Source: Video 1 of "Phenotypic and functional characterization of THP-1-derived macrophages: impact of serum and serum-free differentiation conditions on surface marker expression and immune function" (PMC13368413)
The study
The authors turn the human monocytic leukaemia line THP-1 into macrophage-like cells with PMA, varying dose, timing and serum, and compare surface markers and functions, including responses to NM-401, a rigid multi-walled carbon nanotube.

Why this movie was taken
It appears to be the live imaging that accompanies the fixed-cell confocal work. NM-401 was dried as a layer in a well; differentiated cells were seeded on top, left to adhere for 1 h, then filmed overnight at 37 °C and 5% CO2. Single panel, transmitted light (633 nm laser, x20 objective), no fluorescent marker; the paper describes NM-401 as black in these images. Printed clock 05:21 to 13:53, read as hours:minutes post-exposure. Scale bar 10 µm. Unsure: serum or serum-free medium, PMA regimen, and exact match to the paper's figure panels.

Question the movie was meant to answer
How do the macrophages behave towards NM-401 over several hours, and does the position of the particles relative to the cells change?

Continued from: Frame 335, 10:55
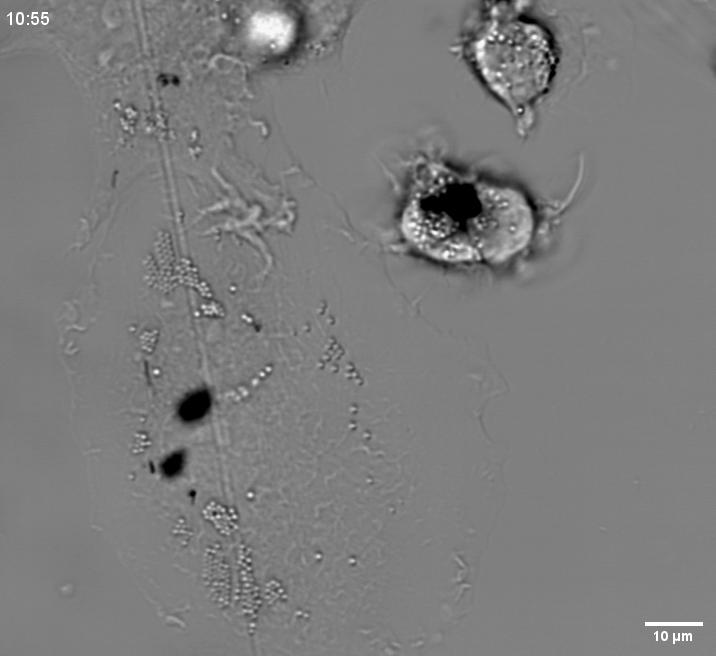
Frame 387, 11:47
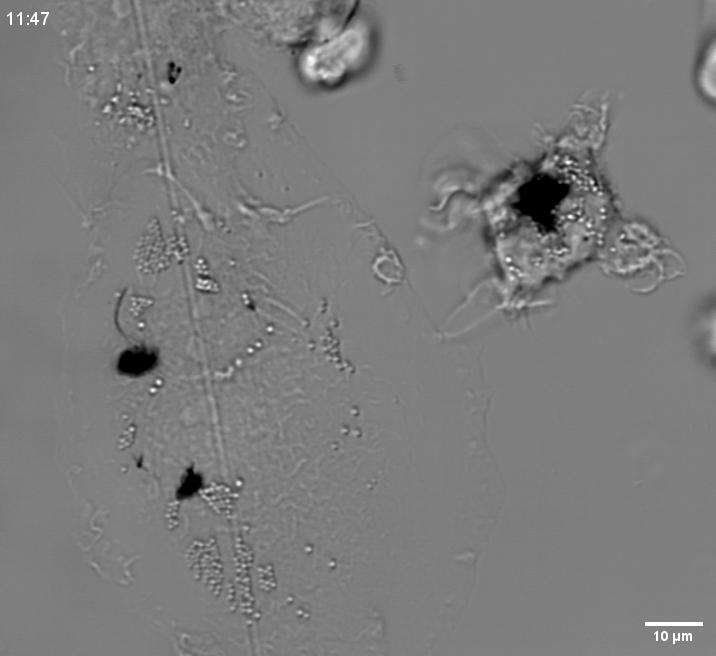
The loaded macrophage keeps its NM-401 load and its motility but still has no lasting front. It rounds up, moves away from its neighbours with curled ruffles on several sides, and by 11:21 has spread into a triangle with three competing processes. About 19 µm out at 11:30, it is back by roughly 10 µm and rounded at 11:38, then spreads again. Competing protrusions and cortical contraction could explain this. The agglomerate stays within the outline throughout, adding support for uptake. The granular visitor returns by 11:12 with black material, meets or overlaps the macrophage's ruffled process, and is gone by 11:21, with no visible transfer.

The domed cell's two black bodies part from about 11 to 23 µm. The larger moves gradually some 12 µm out along the cleft between the two pale, granule-free regions, probably nuclei, and stops at their margin beside a thin, curved dark strand (a bent tube bundle or a membrane fold). The smaller shifts about 4 µm to abut the rear granules. Granules near the larger follow only about half as far, so separate local pulls are likely. A place beside nuclei and granules would suit lysosomal storage, but one plane cannot show enclosure.

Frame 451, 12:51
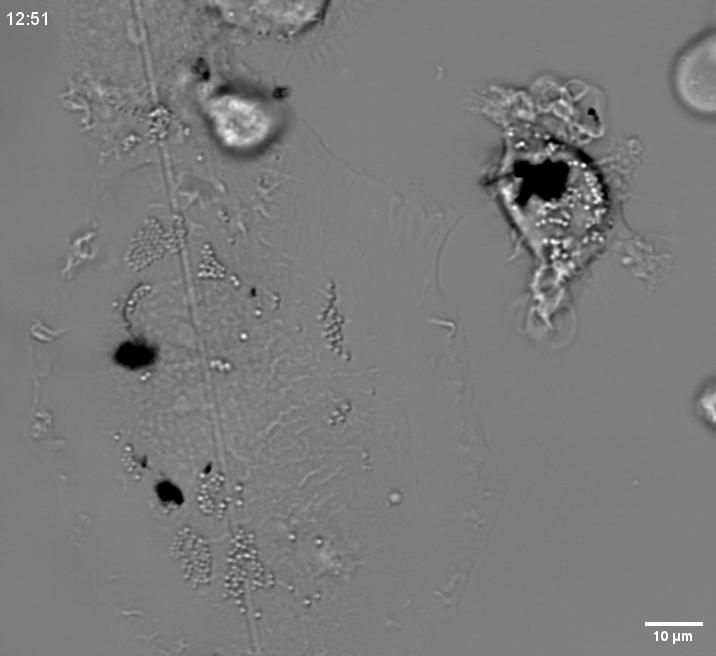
The loaded macrophage keeps remodelling without getting anywhere: its body ends only a few micrometres from where it began. After rounding by 12:08, it spreads away from its neighbours while a fine strand still joins its opposite side to them at 12:19. By 12:30 granules fill a long, ruffled process, but the cell then withdraws it and by 12:51 stretches along a new axis, probably through competing actin protrusion and contraction. The agglomerate turns but stays in the cell body, perhaps too bulky or rigid to follow granules into processes. A thin dark rod crosses the nearby margin at 12:51, so complete enclosure remains unproven. The macrophage also catches fresh material: a small black fragment lies free beside it at 12:47–12:49, meets a ruffle at 12:50 and sits inside the ruffle's loop at 12:51.

The domed cell's larger body has nearly stopped beside the curved dark strand. The smaller leaves a fragment beside the rear granules, dips rearward by 12:40 and partly returns. A few small granules go with it, but the larger patch it had abutted stays behind, so a local pull fits better than sustained rearward flow or movement of the whole cytoplasm.

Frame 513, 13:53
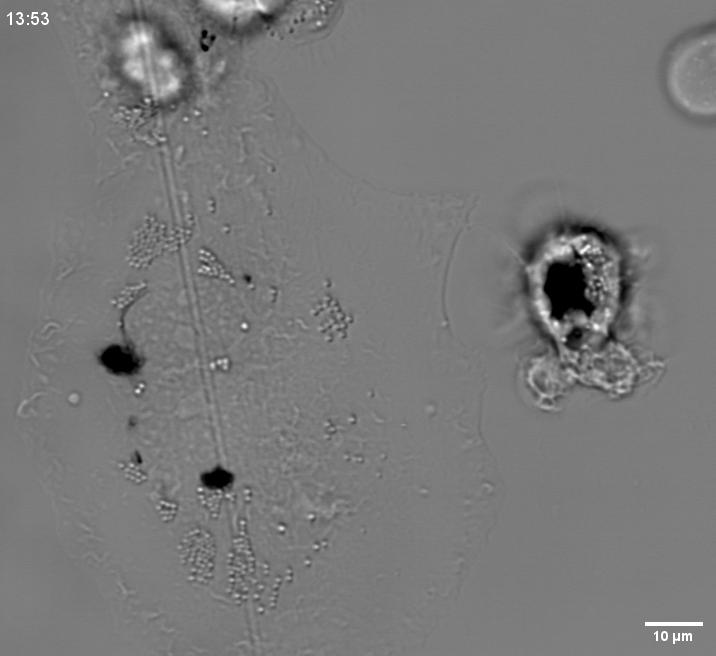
The loaded macrophage first draws in its new fragment, then advances with its whole NM-401 load along the outer edge of the domed cell's lamella. The fragment passes from the ruffle down a process by 12:55, enters the cell body by 12:58 and reaches the agglomerate's margin by about 13:09, roughly 13 µm from its capture site. Such inward travel fits phagosome or macropinosome transport, though one plane cannot show the enclosing membrane. The cell spreads with ruffles on many sides, elongates by 13:22 and gathers a bulky, ruffled lobe by 13:32. Between 13:43 and 13:53 it contracts and moves a net 15 µm or so, with a backward swing around 13:48, probably as rear adhesions release under myosin tension. At the end it is compact and tall with ruffles ahead, so still active, with no visible rupture. The agglomerate stays within the outline, strongly favouring uptake, though straight rods near the cleft at 13:32 leave full enclosure unproven.

The domed cell's smaller body travels about 9 µm across to the fragment by the rear granules and joins or overlaps it. The granules formerly beneath it stay behind, again favouring a local pull. Engulfment there remains unclear.

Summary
These PMA-differentiated THP-1 macrophages gather material through adhesive membrane contacts, probably using actin protrusion and myosin contraction to move both themselves and NM-401. From 05:21 to 05:51 a granule-rich cell migrates about 55 µm, towing a dark rod in its tail, then reels the tail in by 06:19. A larger agglomerate meets one of its processes at 05:49, its tail at 05:54 and a ruffle at 06:15, abuts the cell from 06:21, shifts to the domed neighbour, and by 07:15 touches the macrophage again. Firm holding from about 07:36 leads to inward drawing at 08:17 and a central position by 09:04. The macrophage keeps this load through ruffling, rounding and reversals. It still catches a small free fragment at 12:51, which reaches the cell body within about seven minutes, and it moves a net 15 µm or so between 13:43 and 13:53. The domed cell follows another course: it flattens into a broad sheet by about 09:13, while its black bodies move, part and join, ending near its probable nuclei and granules without proven engulfment. Other cells carry black cores and make brief contacts, with no visible transfer. The loaded macrophage shows no visible rupture.

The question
The movie answers it partly. Particle position clearly changes relative to cells: the agglomerate lies between two cells at 06:43, in the macrophage's cleft at 08:17, and within its outline at 10:31 and 13:53. Retention through migration and shape change strongly favours uptake, which took hours and followed at least one failed hold. Straight rods near the margin at 12:51 and 13:32 leave full enclosure unproven, and one transmitted-light plane cannot separate inside from on top. Single NM-401 tubes (about 4 µm long and 67 nm thick; PMC6669589) are too thin to resolve here, so the movie follows bundles and agglomerates only. With few cells and no untreated control, it cannot show how common this is or whether NM-401 alters motility.

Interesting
1. The agglomerate changes hands before capture (06:21–07:42). Neighbours may compete for particles too large to enclose quickly. The movement and repeated contacts are clear; pulling by cells is likely, but flow is possible, since loose debris drifts past. Labelled membrane and actin, with actin or myosin inhibitors and bead-only flow controls, would test this.

2. The flattened cell's granules lie in tightly packed patches around its probable nuclei (10:31, 13:53), whereas few were visible at 05:21. They could be lipid droplets or endolysosomes. The packing is clear; a true increase is uncertain, since flattening brings more into focus. In other work, multi-walled nanotubes perturbed lipid metabolism in THP-1 macrophages but made foamy cells only in a rat line (PMC12472611). Neutral-lipid and lysosome dyes in z-stacks, with and without NM-401, would identify and count them.

3. The same macrophage draws in a small fragment in minutes (12:51–12:58) but needs about an hour and a half from firm hold to central position for the large, rod-bearing agglomerate. Size and rigid projections may limit how fast membrane closes, although the cell's state also changed over time. This is a guess from two captures. Tracking many particles of known size with an outside-only membrane label would test it.

